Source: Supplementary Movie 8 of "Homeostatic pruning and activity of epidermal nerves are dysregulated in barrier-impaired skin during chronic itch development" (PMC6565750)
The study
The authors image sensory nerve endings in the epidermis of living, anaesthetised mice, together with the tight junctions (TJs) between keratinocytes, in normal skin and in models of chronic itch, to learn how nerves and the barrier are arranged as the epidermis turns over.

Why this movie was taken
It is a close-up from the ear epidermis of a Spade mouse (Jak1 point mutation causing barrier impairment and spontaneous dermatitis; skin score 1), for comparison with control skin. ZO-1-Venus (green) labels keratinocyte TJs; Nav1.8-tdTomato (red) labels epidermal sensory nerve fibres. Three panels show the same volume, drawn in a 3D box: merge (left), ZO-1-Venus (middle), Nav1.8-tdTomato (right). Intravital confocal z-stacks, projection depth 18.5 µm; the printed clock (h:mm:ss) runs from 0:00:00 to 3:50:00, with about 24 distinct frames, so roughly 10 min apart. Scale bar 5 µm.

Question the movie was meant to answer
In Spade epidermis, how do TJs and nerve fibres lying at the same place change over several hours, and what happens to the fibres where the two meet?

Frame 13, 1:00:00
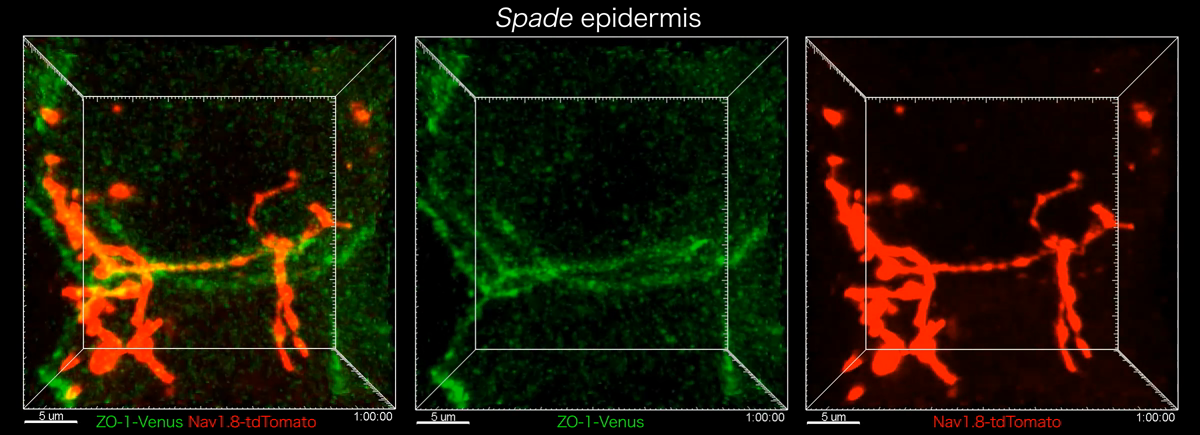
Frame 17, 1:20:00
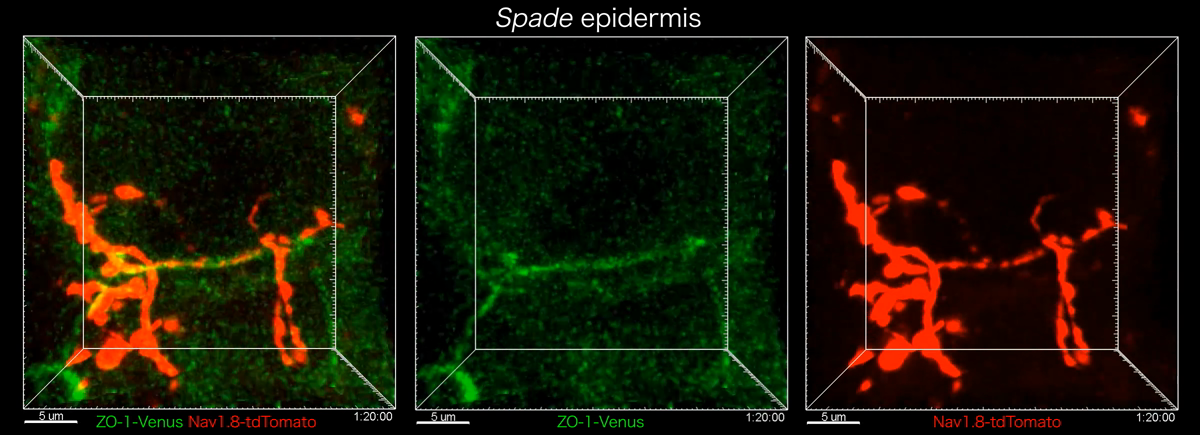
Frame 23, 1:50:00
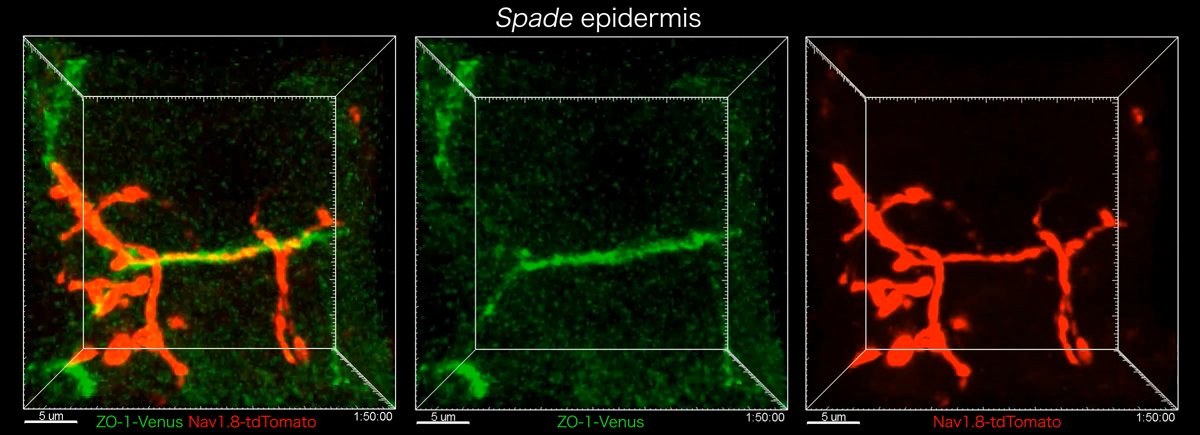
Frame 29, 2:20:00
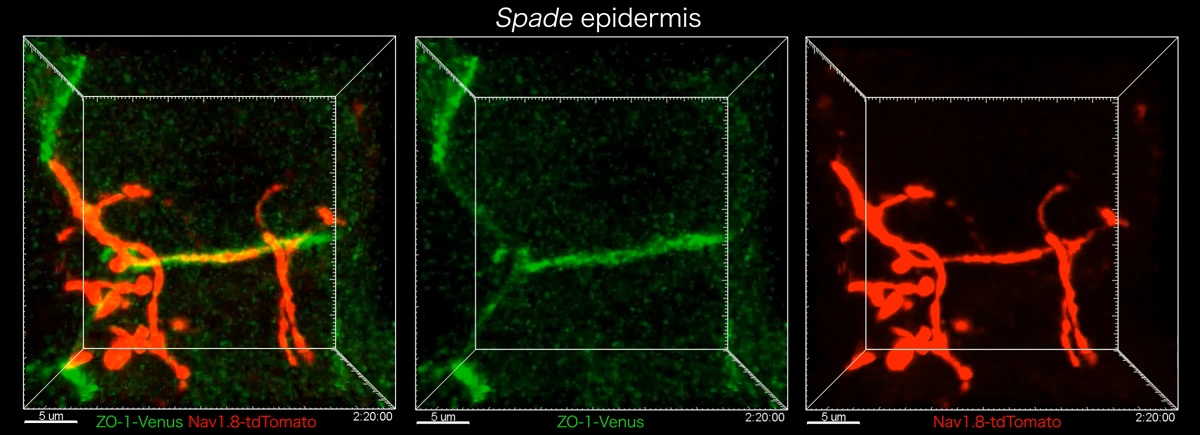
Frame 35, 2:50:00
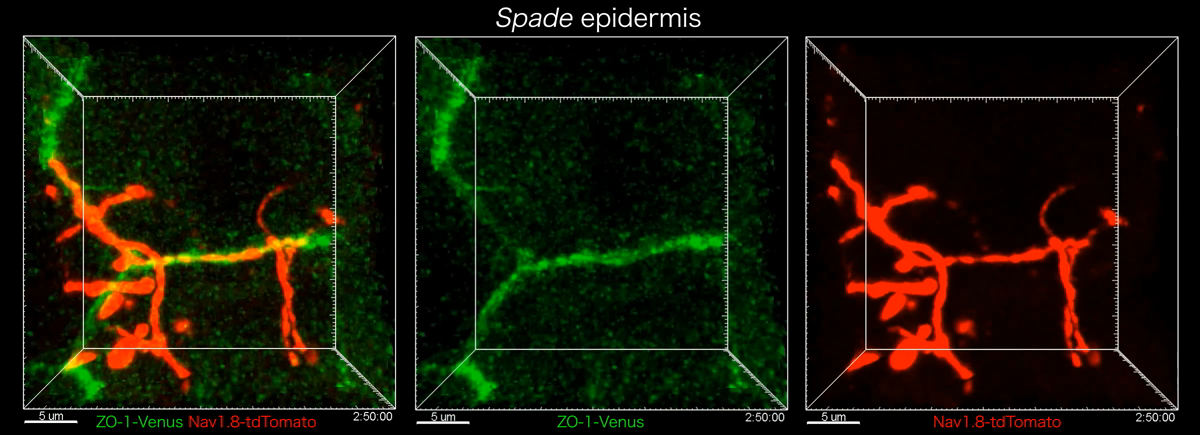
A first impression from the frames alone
An axon beside a tight junction beads almost to breaking and refills, repeatedly. Frames: the smooth fibre becomes lumpy at 0:50, deeply beaded by 1:20 and nearly even by 1:50. It beads mildly at 2:00-2:10 and 2:30, deeply again at 3:10-3:20, and is partly refilled at 3:50. An apparent gap at its branch-point end at 1:40 is bridged by 1:50. Established: axon beading often precedes fragmentation but can be reversible. Inference: a thin membrane tube probably persists and cytoplasm drains and returns, so beading here may be a recurring state of a living ending rather than a step to death. If general, a single snapshot of beaded fibres in itchy skin would overcount degeneration.

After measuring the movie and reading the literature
A skin nerve thins almost away, then refills
In the skin of one itchy mouse, one fine nerve fibre thinned into a string of beads twice in four hours and refilled largely the first time and partly the second, while two other fibres that beaded deeply in the same field did not recover.

Nerve endings in the epidermis are continually cut back. In normal skin a fibre caught by a newly forming tight junction is severed and its remnant breaks into beads. This movie was published to show a Spade fibre that escapes.

What was not tested comes first. There is no membrane label, calcium signal, raw stack or fast sampling, so neither the cause nor the idea of an emptied membrane tube can be checked. Everything below concerns one fibre in one recording.

That fibre does escape narrowly. Its red signal falls from about 2000 to 1121 units between 0:40 and 1:20, as a smooth line becomes beads, and is back at 1778 and almost even by 1:50. It falls again to 1044 at 3:20 and ends at 1460. It never reads as dark: 54-60 over a background of 14-19. The comparison matters, because the same kind of measure drops to 0-5 in a nearby fibre that truly fragments. The first refilling brightens all thirds of the fibre equally within 10 min, as refilling predicts and a tip growing from one end does not. The adjacent shaft stays smooth meanwhile.

Several measurements pull the other way. At 1:20 some nearby structures dim too, exaggerating the trough. The second recovery is partial and confined to the arbor side. The loop and descending branch are lost by the end. In this recording 1 of 3 deeply beaded fibres recovered; the offcut fragmented and a lower-left fibre stayed faint. So beading here was more often followed by decline than by recovery, and 'a recurring state' rests on two episodes.

The first thinning ends exactly as an old junction line vanishes and a new one takes over along the nerve, which looks like abandoned pruning. But the second thinning has no such hand-over, and the descending branch thinned mildly at the same time as the first. The link is one coincidence.

In normal skin, one thick branch shows a neck that dims and is bridged again, so reversible necking need not mark disease.

The paper prints one cycle in Fig. 4e without comment, and Supplementary Fig. 4a shows the offcut that did not recover. Reversible beading is known in central axons (PMC7886671). What remains is a description of one epidermal fibre: a new case of a known kind. It shows that a beaded fibre can survive, not how often.

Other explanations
1. Retraction and regrowth, or exchange of bundled neurites (about 0.17). For: blunt end and dim bridge at 1:40; second refilling from the arbor side only; tips here grow up to 10 µm/h. Against: whole-length, even refilling within 10 min at 1:30.

2. Gradual degeneration with fluctuations as the whole account (about 0.18). For: declining baseline, lost neighbours, 2 of 3 deeply beaded fibres not recovering. Against: the near-complete return of an even fibre at 1:50.

3. Depth, focus or display artefact as the whole account (about 0.05). For: local dimming at 1:20, saturation, perspective projection. Against: steady shaft; second episode without ZO-1 loss.

4. Anaesthesia, tape mounting or light as the stressor: cannot be excluded, and would be a cause and not an alternative event. Ears were taped to a coverslip under isoflurane.

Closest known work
Nearest known: PMC7886671 (review, opened at passages): varicosities form within 5 s of mechanical stress in cultured central neurons and recover partly (over 20 min for half recovery); it also cites Nikic 2011 for spontaneous recovery of some varicosities in living EAE mice. Same: reversible axonal beading on tens of minutes. Differs: central axons with imposed stress or inflammation.

PMC6565750 (opened): same fibre; reports survival and TJ turnover, prints one cycle unremarked.

PMC8785443 (opened at passages): transverse compression induces varicosities with slow, incomplete recovery in cultured cortical neurons. Differs: not skin.

Nikic 2011 was searched for and not found; known here only through the review. Searches on epidermal and corneal endings returned no live recovery (titles and openings only).

Left as new: the description of near-complete beading and refilling in one epidermal sensory fibre, and its timing against one TJ hand-over.

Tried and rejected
Automated dip-and-recover search in Movies 3, 5, 6 and 7: inspected hits were mostly moving tips, reshaped arbors or box ticks, so no rates or Spade-versus-control comparison are given. A second Movie 7 fibre seemed to recover at 100-120 min but had changed shape, and a strand above it broke up: not counted. The lower-left fibre was tested as a second survivor and shows no refilling. The late offcut traces jump to other fibres once the offcut is gone, so only its early values and the pictures are used. TJ turnover as the cause of both episodes was rejected. Volume loss cannot be computed from a saturated display.

